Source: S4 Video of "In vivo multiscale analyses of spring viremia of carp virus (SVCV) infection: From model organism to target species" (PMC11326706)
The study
The authors make fluorescent and luminescent versions of SVCV, a fish rhabdovirus, and use them to follow infection and innate immune responses in live carp and zebrafish larvae.

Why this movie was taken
It is an uninfected control in a wounding experiment. An infrared laser made a crescent-shaped injury in the trunk epidermis, just above the urogenital aperture, of an anaesthetised 3-day-old Tg(mpx:GFP)i114 zebrafish larva. The larva was then bathed for 1 h in control medium without virus (mock infection), rinsed, and mounted in side view for confocal imaging. Green: GFP in neutrophils. Red: the mCherry channel, which reports virus-infected cells in infected larvae; no virus was given here. Single panel. Recording is stated to start about 4 h after wounding (2 h after mock infection) and last 18 h, one image stack every 2 min; the printed clock, counted from the start of recording, runs 0 to 19.008 h. No scale given.

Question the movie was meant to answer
How do the number, position and movement of neutrophils around a laser wound change over time in a larva without virus?

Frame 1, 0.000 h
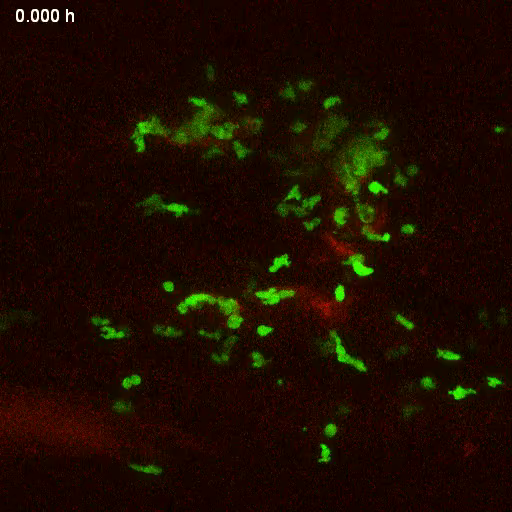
Neutrophils have already gathered at the wound, so the movie opens in the middle of the inflammatory response. Most GFP-positive cells lie in and around a curved band that matches the crescent-shaped burn, with the densest clusters on its dorsal side. There, cells overlap into hazy masses, probably neutrophils stacked at several depths, perhaps with some GFP shed by dying cells. Others are elongated or lobed, as crawling neutrophils are, and some are round; one still frame cannot show which are moving. Ventral and posterior to the wound, scattered cells may be recruits in transit or residents of the caudal haematopoietic tissue, which stores neutrophils near this region at 3 days.

In other zebrafish wounds, damaged epithelium releases hydrogen peroxide, ATP and lipid and chemokine signals that draw neutrophils from such stores. They clear debris and microbes, then leave by reverse migration or die and are engulfed, largely by macrophages, which are unlabelled here.

No virus was given, so the mCherry-channel signal along the burn is probably autofluorescence from damaged tissue, and the broad ventral haze probably comes from gut or yolk. This control will show whether neutrophils stay, turn over or disperse when injury is the only added stimulus.

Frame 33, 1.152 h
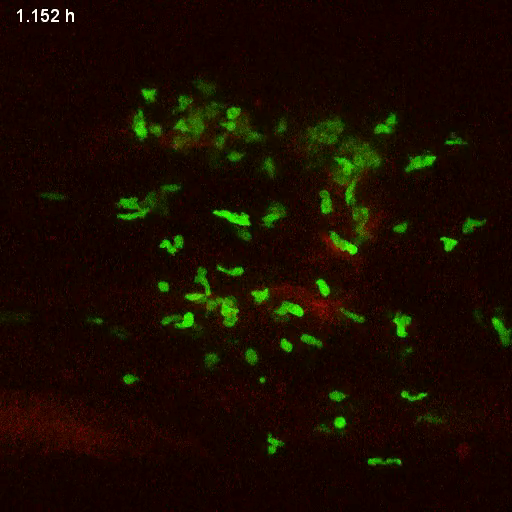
The wound is holding its neutrophils as a crowd while individual cells keep moving, so the steady overall pattern is dynamic. Between the arms of the crescent, elongated and branched cells change shape and position within about 10 minutes, and more occupy this uninjured skin than at the start. They look like cells patrolling between damaged edges, steered by actin-driven protrusion toward local cues. Along the ventral arm, a chain of touching cells breaks up within about 25 minutes, but a clump stays and reshapes in place. A round cell at its end hardly moves, so it is probably resting, adherent or dying.

The hazy dorsal masses also persist, although separate cells become clearer in the one farther from the crescent's bend. Such immobility would fit packed, swarm-like neutrophils or GFP debris, perhaps inside macrophages. Cells appear and disappear beyond the wound, suggesting traffic, but with no obvious net gain or dispersal yet. The mCherry-channel signal stays on the burn, consistent with autofluorescence.

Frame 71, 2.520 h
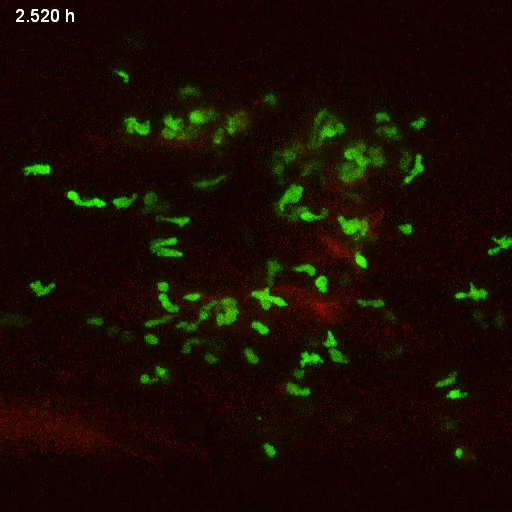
The wound still holds a similar-sized crowd, but its neutrophils now separate more clearly into moving and parked cells. Between the arms of the crescent, cells continually enter, branch, stretch and leave. By 2.052 h several slender cells lie parallel on the open side and shift little for about half an hour, so patrolling includes pauses, perhaps guided by the underlying tissue.

The dorsal masses rearrange too: near the bend, haze resolves into distinct, reshaping cells. This weakens my earlier suggestion that these masses were immobile or mostly GFP debris; they are more likely stacked, largely living neutrophils.

On the ventral arm, the clump repeatedly bends into an arc or partial ring, perhaps around debris or an unlabelled macrophage. The round cell beside it stays put for the whole interval while others touch it, as do a few cells ventral to the wound. Local retention, with traffic still passing beyond the wound, fits ongoing inflammation better than clear resolution.

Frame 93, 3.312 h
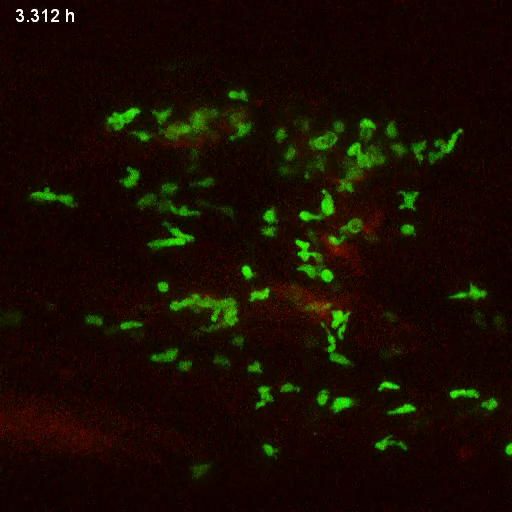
The inflamed wound still holds its neutrophils while exchanging individual cells. On the ventral arm, the clump loosens into separate cells by 2.916 h, then re-forms as a longer, continuous chain along the burn and ends as an arched band. Repeated loosening and re-forming suggests that neutrophils join and leave a local attraction site; short-range signalling such as the leukotriene B4 known from other swarms could do this, but is untested here.

Near the bend, cells crowd, branch and separate within minutes. One becomes a ring with a dim centre from about 2.9 h, perhaps rounded around a large vacuole or engulfed debris. Motility differs sharply between neighbours: the round cell beside the ventral clump, another inside the bend and a branched cell beyond the wound hold their positions for the whole interval. The last still extends arms, so staying put need not mean dying.

More cells now lie ventral to the wound, but their changing positions do not establish whether they are arriving or departing.

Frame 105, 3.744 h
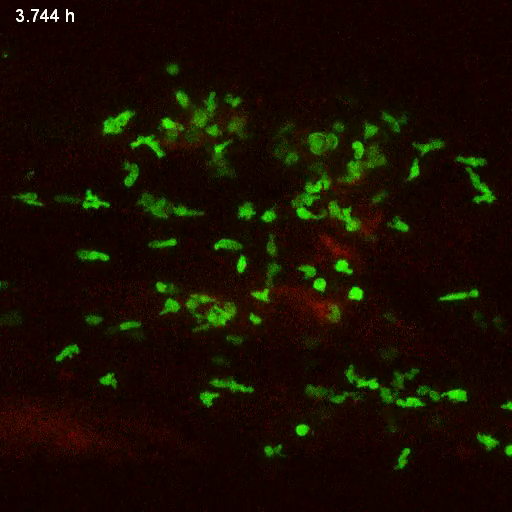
Neutrophils are now visibly leaving part of the wound while others stay, so retention and departure run side by side. This is not yet net loss: GFP-positive cells cover about a fifth more area than at the start, with much of the gain ventral to the wound, so recruitment probably still outpaces exit about 8 h after injury. A small group at the ventral edge of the burn, near the bend, shifts ventrally away from it between 3.384 and 3.528 h, then merges into a loose row of cells that lengthens by 3.744 h. This is the first directional hint of reverse migration, though neighbours mix too closely to prove each cell's identity. The row probably follows a tissue boundary or vessel. Farther posterior, cells briefly cluster around 3.456 h, then spread, so clustering does not require the burn itself.

On the ventral arm, the clump breaks up and contracts into a compact mesh with dim gaps, consistent with neutrophils packed around debris or unlabelled cells. The parked cell inside the bend turns oval and rounds up again, so it is probably alive and adherent. The ringed cell persists until about 3.6 h, when crowding neighbours obscure it; its fate is unclear.

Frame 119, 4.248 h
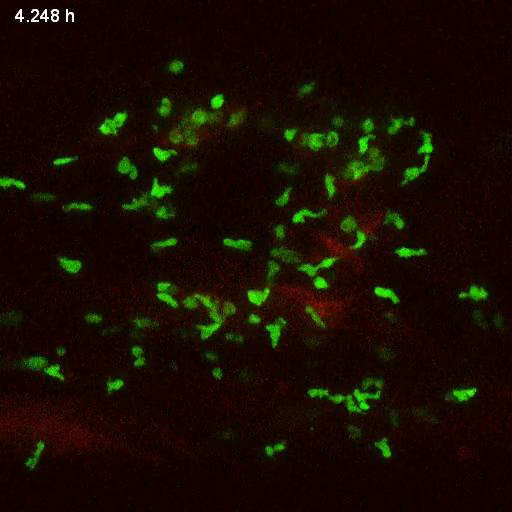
The crowd at the wound is locally thinning, although many neutrophils remain. Near the bend, a dense group strings out along the burn by 3.996 h, then breaks into a few separate, crawling cells. One elongated cell apparently crosses to the uninjured side between about 4.0 and 4.25 h, consistent with local dispersal, though it could still return.

Two rod-shaped neutrophils between the arms and the round cell inside the bend hold their places as neighbours pass or touch them, so retention differs cell by cell, perhaps through adhesion or confinement. In the dorsal mass, two rounded cells, one with a dim centre, also persist. The ventral-arm mesh opens into a looser chain, suggesting weaker local clustering for now.

The ventral row repeatedly spreads and regroups, ending as a compact cluster; this weakens my earlier reading of it as directed departure. Faint long streaks there at 4.176 h may be cells moving quickly during stack acquisition, possibly along a vessel.

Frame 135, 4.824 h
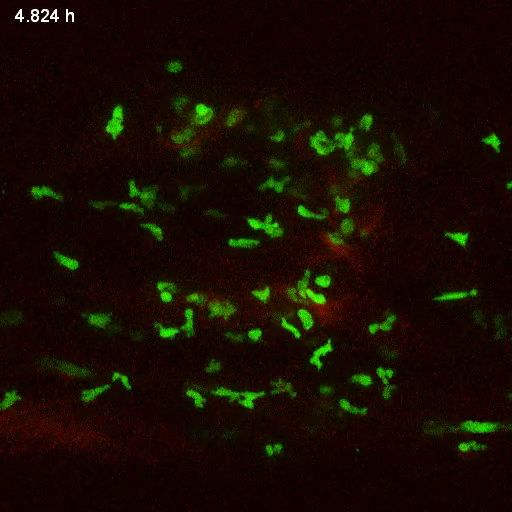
The wound is drawing or keeping neutrophils again at its bend, so the thinning in my last note was a fluctuation rather than the start of clearance. At 4.428 h the round cell inside the bend has few close neighbours. Elongated cells then crowd beside it, tightly by 4.716 h, and several remain at 4.824 h. Residual damage cues or signals from neutrophils already there could cause this; the round cell is not necessarily the attractant.

Elsewhere the groups loosen. The dorsal string outside the bend disperses, while the ventral-arm chain separates around a small, hazy core. The compact ventral cluster spreads into a row, then into smaller groups, some closer to the crescent's open side. These cells may be following a tissue boundary.

Of the two rod-shaped cells between the arms, one keeps its place until about 4.65 h, then shortens, bends and crawls away by 4.824 h, while the other stays, so parking can be temporary. Long smears parallel to the trunk again suggest rapid movement, possibly along vessels.

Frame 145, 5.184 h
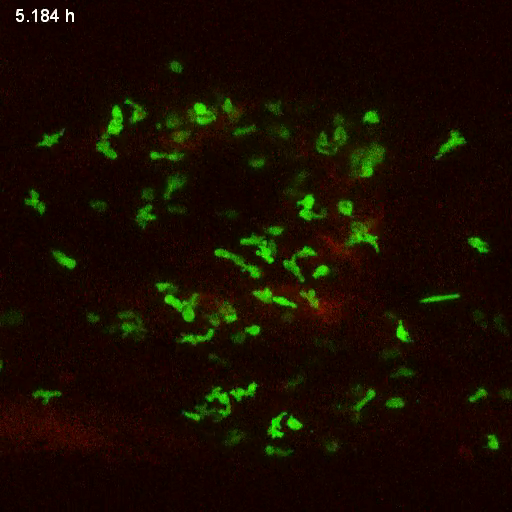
The wound is exchanging neutrophils, with the clearest sign yet of arrival and departure at the same time. One cell appears far beyond the bend at 4.896 h, seems to pass along a straight, rod-shaped neutrophil, emerges on its wound-facing side by 5.076 h and is probably the branched cell on the burn at 5.184 h. Meanwhile an elongated cell leaves the crowded bend by 5.112 h and is probably the one farther outside at the end. Such traffic fits lingering attraction together with reverse migration, though touching cells make both identities uncertain.

At the bend, neutrophils gather tightly on the burn around 5.076 h, then largely spread into the skin between the arms. The round cell stays close by throughout, deforming slightly, and the remaining parked rod barely shifts as neighbours crowd it.

Ventral to the wound, another group tightens by 5.112 h and opens within minutes, supporting brief, reversible clustering away from the burn, perhaps through neutrophil-to-neutrophil signals.

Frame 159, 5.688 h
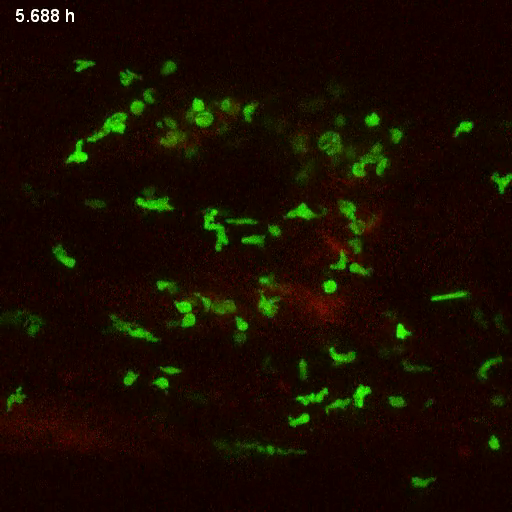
The neutrophils are regrouping again, and part of the bend empties while others stay at the wound. Elongated cells crowd its ventral half from about 5.364 to 5.508 h, but by 5.616 h they have left that burn nearly clear, and cells appear just ventral to it; some are probably the same ones. The round cell stays, edging toward the burn and rounding fully, so the crowd's departure does not release it. It may be strongly adherent or becoming unwell.

On the ventral arm nearer the bend, a lobed neutrophil has kept almost the same spot since the start while others touched it and left. By 5.544 h it shows a thin dorsal process, then it broadens and dims by 5.688 h, as a cell flattening against the tissue might, though overlapping neighbours blur the change.

The ventral group shifts stepwise toward the bend side before spreading out, as if cells share a cue or a guiding tissue track. At the far end of the dorsal arm, a cluster tightens by 5.508 h, then strings out away from the wound.

In the dorsal mass, a large, mottled round body persists, perhaps a macrophage holding GFP-positive remains or a few packed neutrophils. A long ventral streak stays in place between 5.616 and 5.688 h, so it, at least, is more likely stretched or aligned cells than the rapid movement I proposed for earlier smears.

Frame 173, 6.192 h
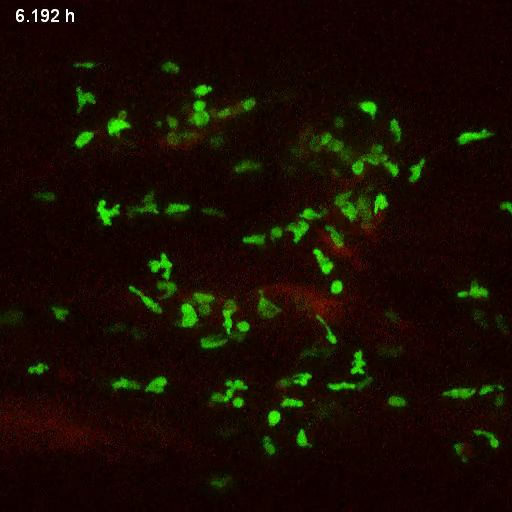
The bend refilled and emptied again within about half an hour, so neutrophils still revisit the burn without settling there. Elongated cells reach it by 5.868 h, crowd it around 5.940 to 6.012 h, and mostly leave the round cell's side by 6.120 h. The round cell stays, becomes bean-shaped amid the crowd and then rounds up again, favouring an adherent living cell over the unwell one I suggested.

On the ventral arm, a dim triangular cell is exposed from 5.724 h exactly where the lobed neutrophil had been parked, with the same thin dorsal process. It is probably that neutrophil, flattened and therefore dimmer; a macrophage with engulfed GFP, uncovered when neighbours left, is less likely but not excluded. A bright neutrophil overlaps it at 5.904 to 5.940 h, separates, stretches across the burn and is the thin-tailed cell outside at 6.192 h. That fits a crawling cell pulling its rear free, and the triangular cell barely moves.

The mottled body in the dorsal mass gives way to smaller round bodies after 5.940 h, which favours packed neutrophils, although macrophage movement remains possible. Beyond the bend, the straight rod becomes branched nearly in place, so this parked cell remains active.

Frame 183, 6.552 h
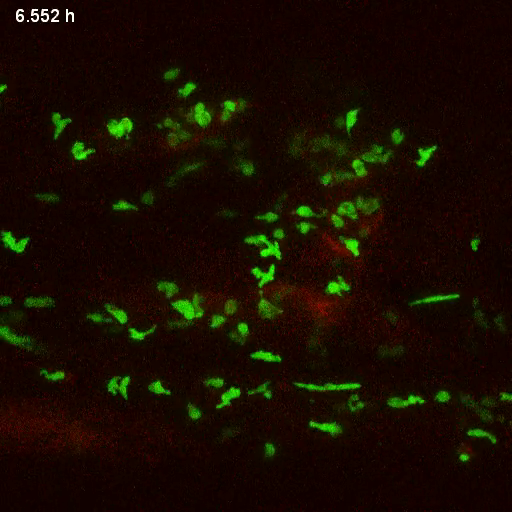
The neutrophils redistribute across the uninjured skin between the arms rather than clearing the wound. One bright cell travels in from the open side from about 6.372 h and meets branched neighbours leaving the crowd near the bend. By 6.552 h they form a loose column reaching almost to the dim triangular cell on the ventral arm. That cell holds its place and shape throughout, as a tightly adherent neutrophil or a macrophage would; nothing here shows that it attracts the others.

Beyond the bend, the previously parked branched cell draws out into a thin, straight rod by 6.444 h and creeps toward the wound. Its parking was therefore temporary. This shape suggests crawling through a narrow tissue track, too slowly for transport by blood flow. A similar, longer streak in the ventral row after 6.480 h may be one stretched cell or two end to end.

The round cell at the bend remains, but at 6.552 h it has either extended lobes or been joined by a neighbour.

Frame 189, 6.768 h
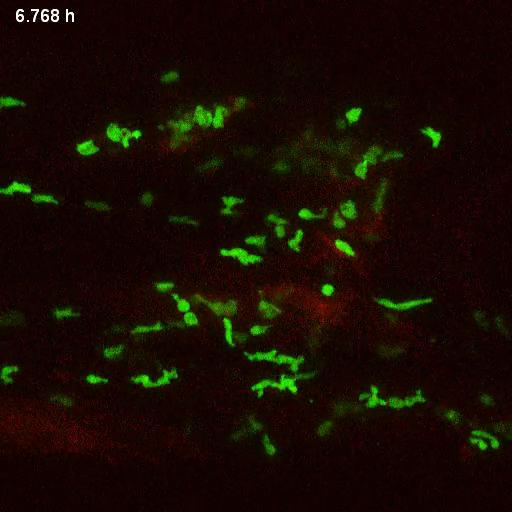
A neutrophil crosses the ventral burn out of the uninjured skin between the arms, so the wound lets cells pass through as well as stop. It overlaps the dim triangular cell at 6.588 h, slides past it and reaches the ventral side by 6.660 h. There it meets cells from the ventral row, and they pack into a tight mass at 6.696 to 6.732 h that opens into two lobed chains by 6.768 h. Assembly and break-up within minutes again suggest brief neutrophil-to-neutrophil attraction or crowding, not a stable swarm. The triangular cell stays put, so contact with it does not hold a passing neutrophil.

The other column cells drift toward the open side, thinning the loose column. At the bend, a neighbour peels away from the round cell, showing that its apparent lobes were a second cell. Beyond the bend, the rod creeps closer to the wound and bends; its extra length at the end may include that departing neighbour. The long ventral streak separates into shorter pieces, favouring two cells end to end.

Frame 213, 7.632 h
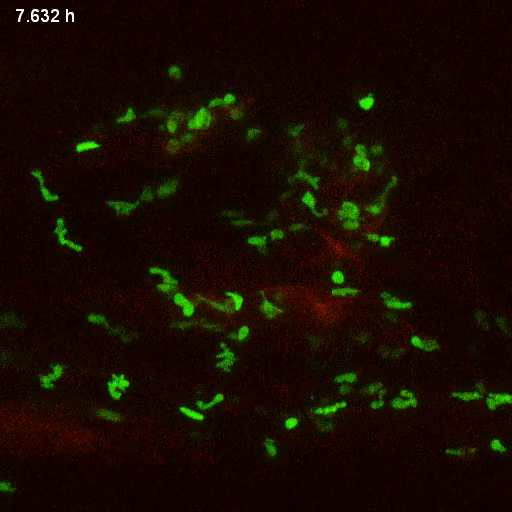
The wound is beginning to lose neutrophils dorsally while a few keep working on one spot ventrally. By about 7.5 h the dorsal mass nearer the bend covers only about half the GFP-positive area it had before 6 h, and the skin between the arms also holds fewer cells. Departure fits this, although movement out of the imaged depth may contribute to the remaining haze.

On the ventral arm, a bright neutrophil curves around a dim, rounded cell at 6.912 h. The dim cell is more exposed by 7.056 h, then bright cells overlap or cup it again through 7.632 h. This is the best evidence yet for cells gathering around a target, and could be repeated probing of a macrophage or a damaged neutrophil; engulfment is not shown. The nearby triangular cell stays fixed without being wrapped, so contacts are selective.

Ventral to the wound, the chains regroup farther toward the bend side by 7.056 h, then spread into a row. The group thus travels briefly along the trunk before dispersing. Between the arms, neutrophils bunch at 6.912 h and separate by 7.056 h, and the loose column is gone.

At the bend, the round cell keeps its place as neighbours crowd it and leave. Beyond the bend, the rod shortens and thickens nearly in place, so its creep toward the wound has stalled.

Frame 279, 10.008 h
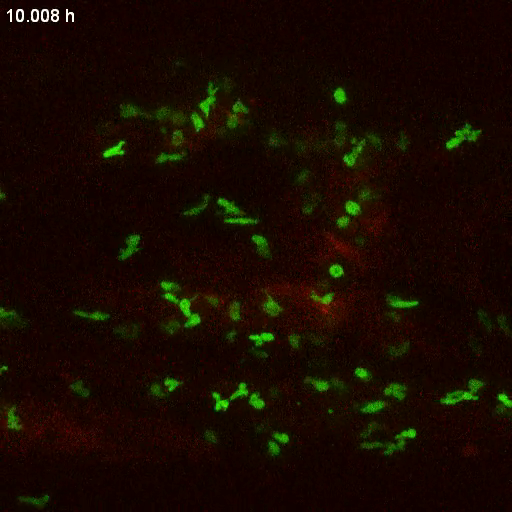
The wound now loses neutrophils at several sites together, and for longer than in earlier fluctuations, which fits fading local attraction and early resolution. The elongated and branched cells crowding the bend at 7.632 h thin out by 8.424 to 8.820 h, halving the GFP-positive area there, and only a few mostly rounded cells and dim neighbours remain at 10.008 h. The dorsal mass nearer the bend keeps shrinking, to about a third of its area near 4 h, and the ventral-arm clump loses about a fifth. The ventral row does the opposite, filling until about 9 h before easing. This contrast argues against a general loss of signal and suggests that some cells moved ventrally, but crossing paths hide where individuals went.

On the ventral arm, a bright neutrophil still cups the dim cell at 8.424 h but is gone by 8.820 h. A dim oval cell remains there to the end, favouring prolonged contact over engulfment. The triangular cell also holds its place, even when a branched cell touches its thin extension at 9.216 h and later separates.

The round cell at the bend persists and shows a dim centre at 10.008 h, possibly a vacuole or the nucleus; its position alone does not establish its health.

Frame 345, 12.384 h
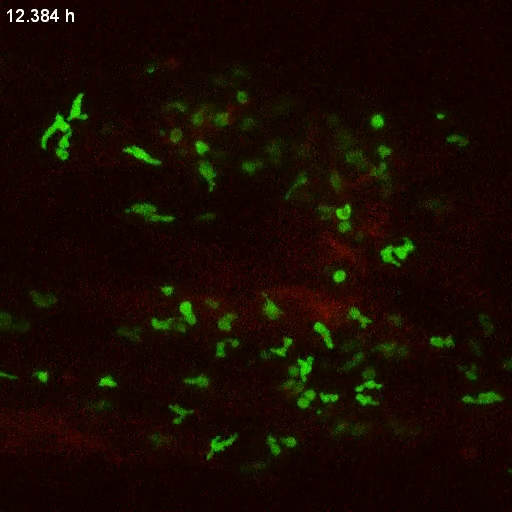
The bend stays sparsely populated for over two more hours while neutrophils gather ventral to the wound, so local thinning continues without general clearance. The ventral group packs into a dense network by 10.800 h, is concentrated nearer the bend side through 11.592 h, then loosens. By 12.384 h branched cells occupy the gap between it and the burn. This favours redistribution, with brief neutrophil-to-neutrophil attraction probably assembling the crowd, though exchange with cells beyond view remains possible.

A bright neutrophil touches the triangular cell at 11.592 h and is probably the one farther along the arm by 11.988 h; the triangular cell again stays fixed. Beyond the bend, an elongated cell holds its place until 11.592 h, then is gone by 11.988 h.

The round cell at the bend loses its dim centre, so that feature was transient. Two rounded cells farther dorsally stay paired, one becoming cup-shaped. Round cells also persist in the dorsal mass, perhaps adherent, dying or engulfed.

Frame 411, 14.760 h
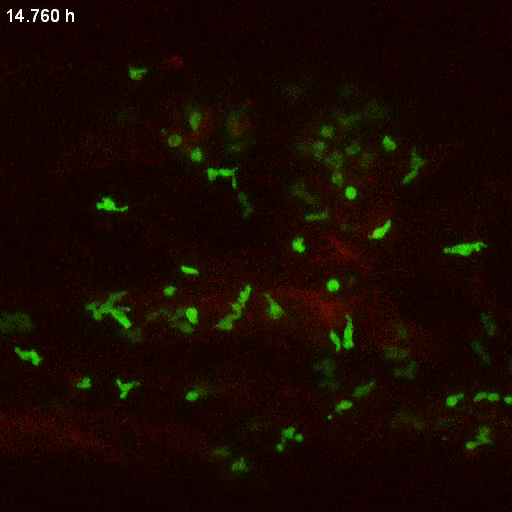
The neutrophil crowd now thins ventral to the wound as well as at the bend, giving a stronger hint of net dispersal than the redistribution I favoured earlier. By 13.176 h the ventral group already covers only about half its peak area, and many of its cells are dim and rounded. It then strings out, some elongated cells reaching toward the burn at 13.572 h, and is down to about a third of its peak by 14.760 h without a comparable crowd forming elsewhere. The dorsal mass farther from the bend also loses about half its GFP-positive area. Cells probably left the view, though movement out of the imaged depth or death could contribute.

Local attraction has not ended. Neutrophils bunch on the ventral arm around 13.176 to 13.572 h, and a tight cluster near the dorsal arm at 13.968 h is gone by 14.364 h.

Bright neutrophils repeatedly overlap the triangular cell, at 12.780 and 13.968 h, then leave it unchanged; others touch the dim oval cell. Such brief visits fit crawling cells probing stationary ones. The round cell at the bend also persists, shifting slightly toward the ventral burn.

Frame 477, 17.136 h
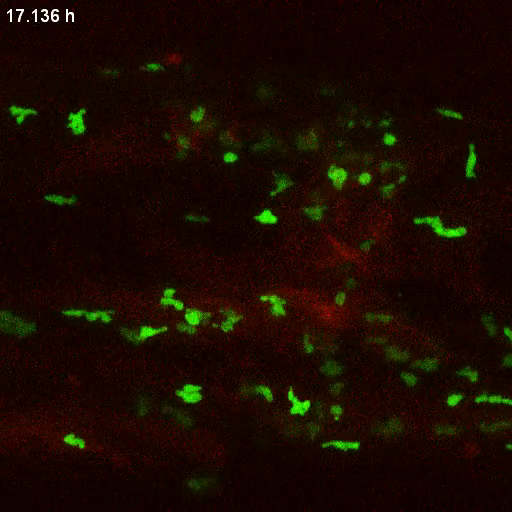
A neutrophil parked at the bend since the movie opened finally changes state. It stays bright and round through about 16.5 h, then shrinks and dims steadily: by 17.136 h its GFP has fallen by nearly half and its area by about a third, while it barely moves. Nothing replaces it, so a crawl-away is unlikely. Shrinkage with GFP loss fits late death or uptake by an unlabelled macrophage; the cell could instead have sunk deeper. Both channels brighten abruptly near 16.3 h, probably an imaging change, so the dimming runs against the trend.

In the dorsal mass near the bend, a dim body breaks up between about 15.6 and 15.8 h, and GFP-positive pieces much smaller than a neutrophil remain there afterwards, consistent with cell fragmentation or shed cytoplasm.

Attraction still comes in bursts. Cells approach the bend by 15.552 to 15.948 h, several branched neutrophils bunch just dorsal to the dimming cell at 16.740 h, and that bunch is gone by 17.136 h. Elongated cells also reappear ventral to the wound, and the ventral-arm group tightens around 16.740 h. Dispersal therefore is not steady, although the brightening exaggerates the later recovery.

The triangular cell is again overlapped, exposed by about 16.2 h, then covered once more.

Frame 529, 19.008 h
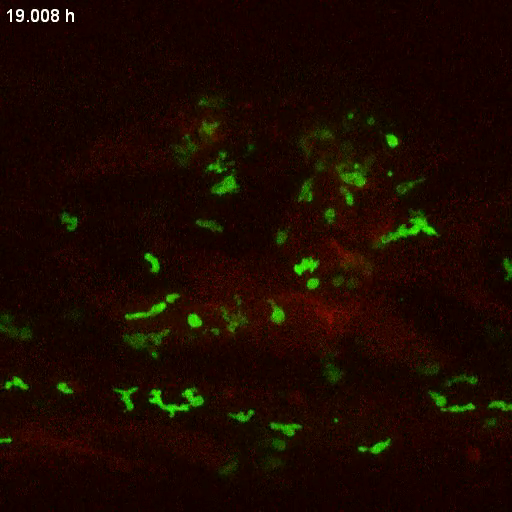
The wound still attracts and holds neutrophils about 23 h after injury, so inflammation in this uninfected larva has not fully resolved. At the bend, the shrunken cell shifts about one cell diameter dorsally by 17.316 h, beside a dim round neighbour already there, and stays small, dim and without visible protrusions. That supports a dying neutrophil, perhaps carried by an unlabelled macrophage, over recovery. A bright, lobed neutrophil crawls in from the ventral side, touches the pair at about 18.36 to 18.43 h and rounds up next to it by 18.540 h, with a branched neighbour by 19.008 h. A crawling cell can thus become a parked one within minutes.

On the ventral arm, the long-lived dim oval cell turns ragged from about 17.2 h and small GFP-positive pieces appear around it. This could be a cell breaking up, or a macrophage holding neutrophil debris. Similar pieces persist in the dorsal mass near the bend. The triangular cell and two round neutrophils keep their places as neighbours come and go.

Beyond the bend, elongated neutrophils approach, draw back and end branching toward the burn. Many dim cells ventral to the bend fade over the last quarter hour, but a fixed mCherry-channel spot disappears too, so changed imaging depth may exaggerate dispersal. Overall, this control shows persistent local retention with continual turnover, despite partial thinning.

